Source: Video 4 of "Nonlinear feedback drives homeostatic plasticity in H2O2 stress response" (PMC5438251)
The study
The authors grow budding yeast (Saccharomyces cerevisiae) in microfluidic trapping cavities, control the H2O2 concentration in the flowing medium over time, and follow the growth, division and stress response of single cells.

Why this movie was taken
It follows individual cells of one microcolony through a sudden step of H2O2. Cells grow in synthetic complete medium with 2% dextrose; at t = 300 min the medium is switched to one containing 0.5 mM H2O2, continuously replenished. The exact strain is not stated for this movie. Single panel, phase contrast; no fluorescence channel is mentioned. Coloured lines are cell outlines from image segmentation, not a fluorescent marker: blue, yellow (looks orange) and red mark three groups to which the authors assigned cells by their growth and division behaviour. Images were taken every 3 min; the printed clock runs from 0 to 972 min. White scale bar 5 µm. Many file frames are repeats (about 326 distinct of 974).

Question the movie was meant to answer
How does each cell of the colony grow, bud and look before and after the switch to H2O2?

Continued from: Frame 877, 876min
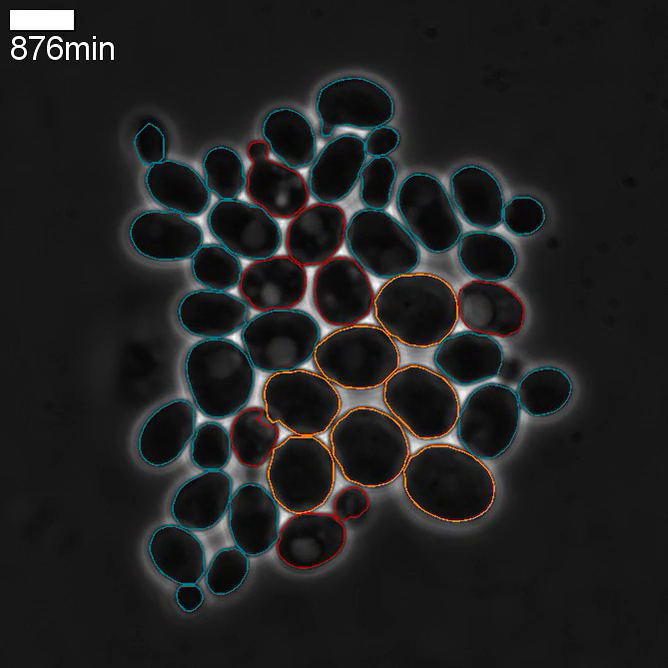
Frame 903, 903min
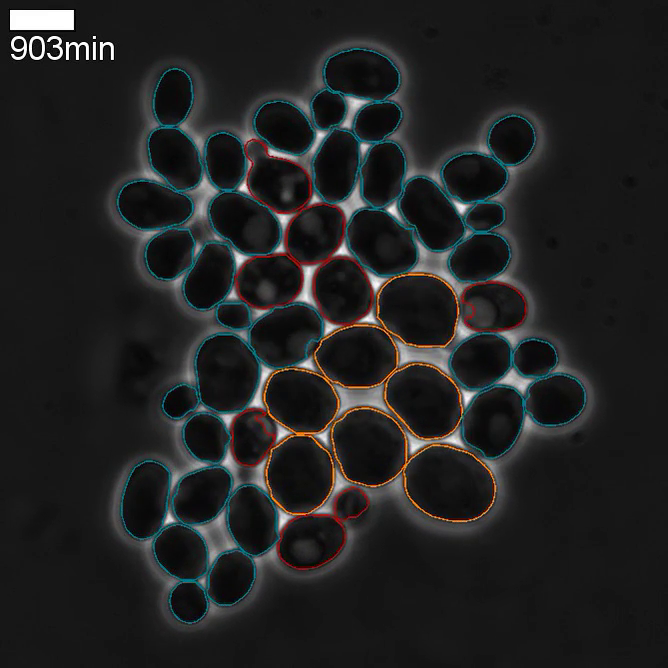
The first recovering group keeps budding about 600 min into the peroxide step, with new cycles starting as earlier daughters break away. The far-left cell shows a fresh bud from about 885 min, roughly 85 min after her last, just as a large neighbour, probably that previous daughter, swings down beside the lower-left cells between 880 and 885 min. Another bud appears at the inner neighbour's corner by 897 min, about 85–90 min after the last one there, once the body occupying that site pivots away. The topmost cell's corner notch at 876 min was probably an emerging bud, now about 2.6 µm across. Existing upper-left, right-edge and bottom buds each gain about 1 µm or more. A further small body at the upper right may have risen into focus.

All seven second-group cells stay unbudded, but mass growth continues in part of the group. The three post-stress daughters enlarge by about 3–10% in outline area, the central cell's the most, while the uppermost cell slows near 28 µm² and the three mothers hold their size. These cells are therefore not failing to build mass; something else, perhaps residual damage, keeps them from starting a bud. Third-group cells remain arrested and unlysed.

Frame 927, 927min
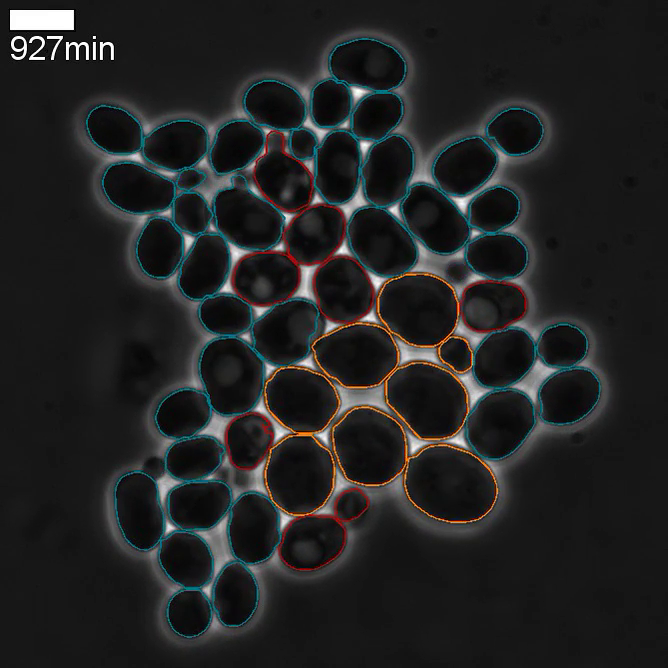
The second recovering group makes its first new bud in roughly 175–180 min: its uppermost cell draws out a corner from about 907 min that shares its outline by 911–915 min and is a separate bud nearly 3 µm wide by 927 min. This is the cell's first visible bud. It emerged itself as a bud about 20 min before the switch, shrank to very slow growth under peroxide, then enlarged from about 10 to 28 µm² in outline area, far beyond the size at which unstressed daughters budded. Growth therefore recovered long before cycle entry, perhaps because residual damage delayed commitment, yet polarised secretion is fast once it starts. Its six large neighbours remain unbudded; the three mothers hold their size while the three daughters still enlarge slightly.

The first group keeps budding. The far-left cell's bud lengthens from about 2.6 to 4.3 µm, and the one at the inner neighbour's corner to about 4 µm. Near the arrested upper cell, another appears around 909–915 min, passing 2 µm by 927 min. Small bodies also surface among the upper-left cells, some probably rising into focus; crowding there may drive the abrupt outward swing of an outer pair by 915 min.

Third-group cells show no clear growth or lysis; the upper cell's stalled bud changes outline as its mother turns.

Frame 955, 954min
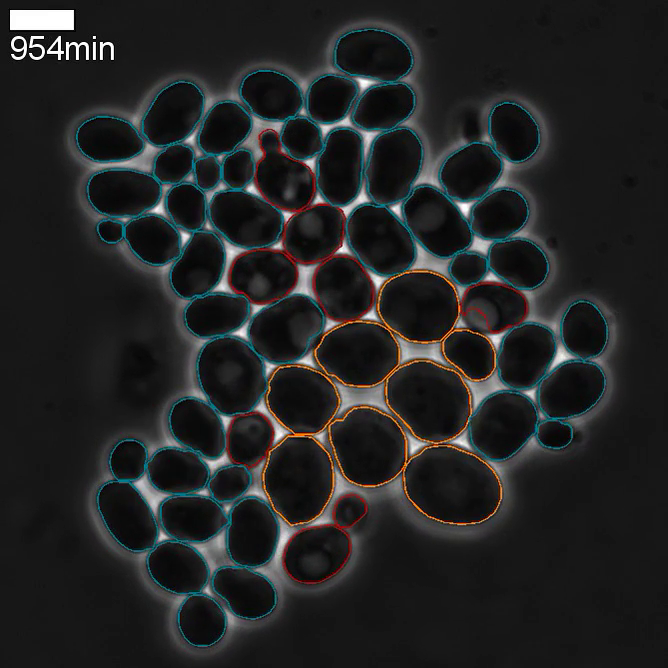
The second group's single new cycle is running to plan under peroxide: the uppermost cell's bud lengthens from nearly 3 to about 4.7 µm in 27 min and stays pressed against her, while she no longer enlarges. The delay in this cell therefore lay before budding, while polarised secretion is fast once started. The other large cells remain unbudded. The three post-stress daughters still gain about 7–10% in outline area, and the lower-left one lengthens by about 0.6 µm, whereas their mothers change by only 2–3%. A notch on a neighbouring cell is too uncertain to call a bud.

The first group keeps founding new cycles. A left-side cell forms a pointed tip by 933–936 min that becomes a nearly 2 µm bud by 954 min, and a lower-right bud comes into view around 939–945 min. Three small bodies at the upper left enlarge to 2–3 µm, although the middle one partly rises into focus.

Third-group cells are arrested for nearly 11 h, with buds near 1.5 and 2.6 µm and no visible lysis. All of them now contain bright, persistent pale bodies, probably vacuoles, that few of the dividing cells match.

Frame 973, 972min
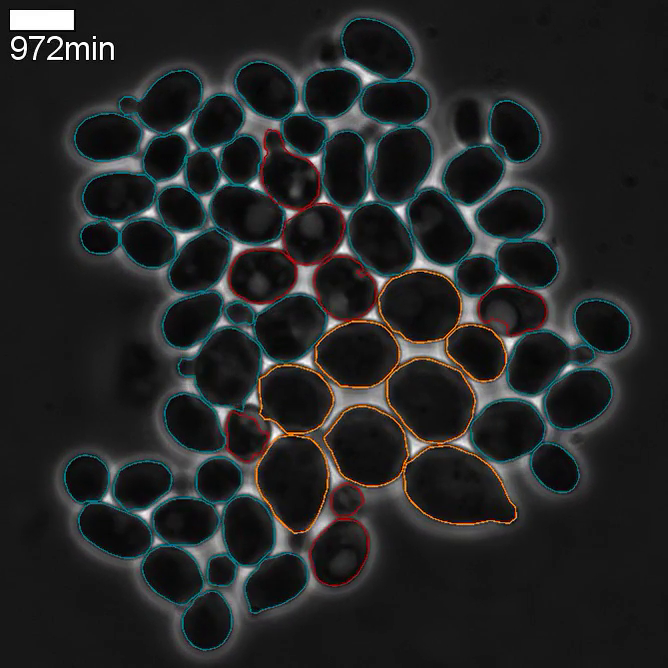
Two more second-group cells are re-entering polarised growth, and both are post-stress daughters rather than the mothers that budded before. From about 960 min the lower-right cell, the swollen cell's daughter, draws one end into a point, lengthening from about 7.8 to 8.8 µm with a small knob at the tip. The lower-left cell, the oval cell's daughter, also tapers, with a tiny body at its point from 967 min. These are probably first buds, some 255–265 min after the daughters' own emergence, so their wait was a delay rather than a permanent block. Their mothers and the central cell have still not budded again, after about 240–275 min. The uppermost cell's bud slows, reaching just over 5 µm.

First-group cycles remain much shorter: the far-left cell and probably its inner neighbour bud again around 963–969 min, some 65–85 min after their last, and new buds appear at the upper left and right edge.

Third-group cells still do not grow. The bottom mother and bud rotate together, so are probably still joined. One cell's jagged outline beside a new small body is not convincing lysis. At 672 min of stress, one colony thus combines fast cycling, delayed cycling and arrest.

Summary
Before peroxide, the yeast colony grows asynchronously by budding. Cells rebud every 75–105 min, while newborns take about 120–145 min from their own emergence to a first bud. At 300 min, 0.5 mM H2O2 slows growth within half an hour. By 390 min most cells have stopped, some with buds frozen at different sizes, and none visibly lyse; a few very young buds keep growing at about half the unstressed rate. Oxidation of thiols and diverted NADPH probably brake biosynthesis while Yap1-driven defences build up.

Growth then picks up gradually in some cells from about 390 min. The upper-right cell buds around 549 min and other recovered cells from about 615 min, still in peroxide. The first group then cycles mostly every 65–115 min, from 4 outlined bodies at 396 min to about 49 at 972 min. The second group goes from 4 to 8: three cells bud around 695–735 min, the fourth only at about 907 min. Its three mothers then hold their size unbudded, while their daughters keep enlarging and begin to taper only at the end. The third group stays at 8 outlined bodies. Adaptation is thus decided cell by cell, perhaps by whether peroxide removal outpaces influx and damage. Other work adds that the peroxiredoxin Tsa1 can confer peroxide resistance by restraining PKA growth signalling rather than by scavenging (PMC7392609).

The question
The movie answers this clearly for growth and budding, and partly for appearance. Before the switch (0–300 min), all lineages grow, with no visible sign of later fate. After it, most cells arrest (390–396 min). The first group resumes rapid budding (549–729 min, continuing to 972 min). The second group regains growth but is slow to bud, giving very large cells (729, 876 and 972 min). The third group neither grows nor visibly lyses, and at least two of its stalled buds remain recognisable to the end.

Appearance also diverges. Third-group cells become persistently patchy, with bright vacuole-like bodies from about 519 min, whereas dividing cells show vacuoles only in some cells and at some times, as before stress. One patch does not identify fate, but the lasting, general change does go with arrest. In the authors' 0.6 mM movie, arrested cells with similar vacuoles exclude propidium iodide for many hours and later take it up without losing their outlines. Absence of lysis here is therefore not proof of life. Crowding leaves some parentage uncertain, and phase contrast shows neither internal H2O2 nor antioxidant activity.

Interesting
1. Cells born under peroxide show no fresh arrest; one buds roughly 105 min after its own emergence, sooner than unstressed newborns. They may inherit antioxidant enzymes. Lasting nuclear Yap1 is less likely, because at 0.4 mM it falls back within about 160 min. The observation is fairly secure, the mechanism a guess. Tagging Tsa1 and Yap1 through division, and removing peroxide for several generations before re-exposure, would test how long protection lasts.

2. In the second group, growth and budding come apart. The fourth cell grows from about 10 to 28 µm² in outline before its first bud, and two daughters wait about 255–265 min from their own emergence. A G1 delay would explain the fourth cell. For mothers of constant size beside growing daughters, a block before division, for example after DNA damage, is an alternative. I am confident of the delay, but not its cause. Whi5, Rad52, septin and nuclear markers would distinguish these stages.

3. Pairs joined at the switch seem to share fate: the far-left bud and its mother recover, the lower-right body and its probable mother both enter the second group, and the topmost, lower-left and bottom pairs arrest. Two daughters that emerged about 55 and 95 min before the switch instead differ in group from their probable mothers. Shared cytoplasm could explain this, although an attached bud depends on its mother anyway. The sample is small. Following many pairs, with a septin marker and an H2O2 sensor, would compare exposure before and after cytokinesis.

